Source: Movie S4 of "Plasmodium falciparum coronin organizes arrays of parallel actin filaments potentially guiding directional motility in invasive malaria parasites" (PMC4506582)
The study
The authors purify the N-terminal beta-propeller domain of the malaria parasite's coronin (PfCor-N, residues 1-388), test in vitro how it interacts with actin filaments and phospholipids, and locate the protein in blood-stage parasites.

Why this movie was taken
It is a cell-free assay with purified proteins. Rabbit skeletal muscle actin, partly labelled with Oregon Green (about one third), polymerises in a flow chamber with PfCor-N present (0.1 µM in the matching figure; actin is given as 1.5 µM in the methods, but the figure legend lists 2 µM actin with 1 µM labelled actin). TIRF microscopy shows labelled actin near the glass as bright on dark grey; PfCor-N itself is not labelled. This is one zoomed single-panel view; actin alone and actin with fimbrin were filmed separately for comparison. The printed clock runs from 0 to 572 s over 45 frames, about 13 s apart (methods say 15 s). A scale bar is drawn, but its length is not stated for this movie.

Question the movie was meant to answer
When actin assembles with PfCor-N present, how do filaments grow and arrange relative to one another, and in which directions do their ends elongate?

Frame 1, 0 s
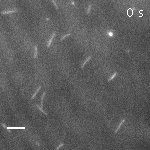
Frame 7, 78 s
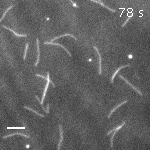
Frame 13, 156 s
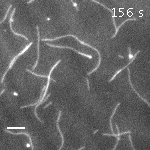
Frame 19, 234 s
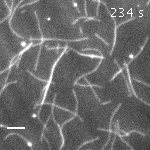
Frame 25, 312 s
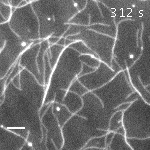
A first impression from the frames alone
The two best parallel bundles both start by contact at growing tips. The central pair first touches at the upper ends (13 s), brightens from there (26 s), and that same end is the one that later grows. In the lower of the two upper-centre filaments a short strand hooks off the right tip at 104 s. By 130 s the terminal stretch is doubled and later extends rightward as a pair. Joining near growing ends puts the tips nearly in register, which explains why both bundles stay doubled almost to the tip. Some coronins are reported from other work to prefer ATP/ADP-Pi actin. A similar preference in PfCor-N is a guess that would favour crosslinking of newly added, tip-proximal actin. Two cases could be chance.

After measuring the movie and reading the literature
Actin filament pairs often join at growing tips
Two actin filament pairs in this test-tube movie first join near their growing ends, as do 4 of 7 joinings I traced in that one chamber, but filaments without the malaria protein also meet mostly end to end, so a preference of the protein for fresh filament ends is not shown.

What cannot be tested here: PfCor-N is unlabelled, nucleotide state was not varied, and there is one PfCor-N chamber (S3 and S4 are crops of S2). Cause is therefore open.

The observation holds. The central filaments are separate at 0 s and form an inverted V at 13 s, touching at their upper ends, where the line is two to four times as bright as the free legs. Doubling runs back to full length by 39 s. The lower end then stays put while the upper end advances, so contact was at the barbed ends. In the second pair a short strand hooks from the right tip at 104 s, the last 8-10 px are doubled at 117-130 s, and doubling grows rightward with its left edge fixed. Both pairs stay doubled nearly to the tip, and joining in register plus shared growth suffices to explain that.

As a rule it is weaker. Of seven joinings traced in the chamber, four are barbed tip to barbed tip. Three are not: a third strand climbs the central bundle 25-29 px behind its tip, the left bundle doubles first at its fixed end and interior, and the S3 arc begins as an overlap near a static end. One growing-tip contact failed to hold, and so did one contact of non-growing ends.

A baseline shows why tips dominate. Isolated filaments approach each other end to end in 44 of 52 cases with PfCor-N and 7 of 8 in actin alone, against 0.70 and 0.59 for randomly placed copies. End-to-end meeting is thus ordinary for short filaments. Its polarity is not. If all end combinations were equal, four of seven barbed-barbed would be unusual (p about 0.02), which counts against my reading; but the cases were hand-picked, and a V gives a parallel pair only when like ends meet, which brings the expectation near 0.35. A modest barbed-tip bias is not excluded.

Controls: in actin alone a group of filaments touches at tips and pairs, then separates; one fimbrin bundle starts at a growing tip yet is antiparallel. Contact at a tip therefore neither needs PfCor-N nor fixes polarity.

The nucleotide idea is untested and weak: published phosphate-release rates leave a 30-60 s old filament 66-94% ADP-Pi, though a gradient is possible by the time of the second pair.

Figure 5b of the paper marks these tips; Figure 4 shows only end states. Fascin work already describes angled encounter and zippering. What remains new is seven contact positions.

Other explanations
1) Real barbed-tip bias of PfCor-N for a reason other than nucleotide: about 12%. For: 4 of 7, p about 0.02 under the strict null, pointed-end contact that failed. Against: 3 of 7 elsewhere, one growing-tip contact that failed, post-hoc sample, single chamber.
2) PfCor-N prefers ATP/ADP-Pi actin: about 4%. Untested. Against: Pi-release constants of 0.002-0.007/s (PMC3181223) leave a 30-60 s old filament 66-94% ADP-Pi throughout, so the central pair had little gradient; it zipped back over its oldest actin within two frames; a strand joined 7-8 um behind a tip. Weak point of this argument: true filament age at clock 0 is unknown, and by 104-130 s, the time of the second pair, the older end could be down to 40-50%, so a gradient there is possible. 
3) Chance choice of two cases: about 13%. 
4) Optical artefact: about 1%; doubling lasts many frames and precedes the bright particle.

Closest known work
Nearest: PMC9479110 (opened), fascin and actin in TIRF: filaments meet at an angle along short stretches, bundling zippers along them, and early crosslinking of short filaments gives a template. Same: encounter, zippering, early alignment. Different: fascin, pre-grown filaments for joining events, no map of contact relative to barbed ends in the passages read. Left as new: only the contact positions of 7 PfCor-N joinings. PMC4506582 (opened): same movie, parallel growth, no contact-position analysis. PMC3181223 (opened): Pi release only. PMC10638096 (opened): coronin review; passages returned give no ATP/ADP-Pi preference. That preference was not found in searches 17, 26, 33 and remains from memory.

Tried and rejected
Frame duplication and saturation. Bright particle as the source of doubling: attaches later. Bright lower-left end of the left bundle in S4: frame-edge artefact, absent in S2. Row sums for the third strand: contaminated by neighbours, not used. S3 as a replicate: it is a crop of S2. Uniform position null (0.125 and 0.147 for the two pairs): replaced by the encounter baseline of a check. That baseline covers only isolated, non-touching filaments, repeats the same filaments across frames, has 8-15 actin-alone cases and no polarity.

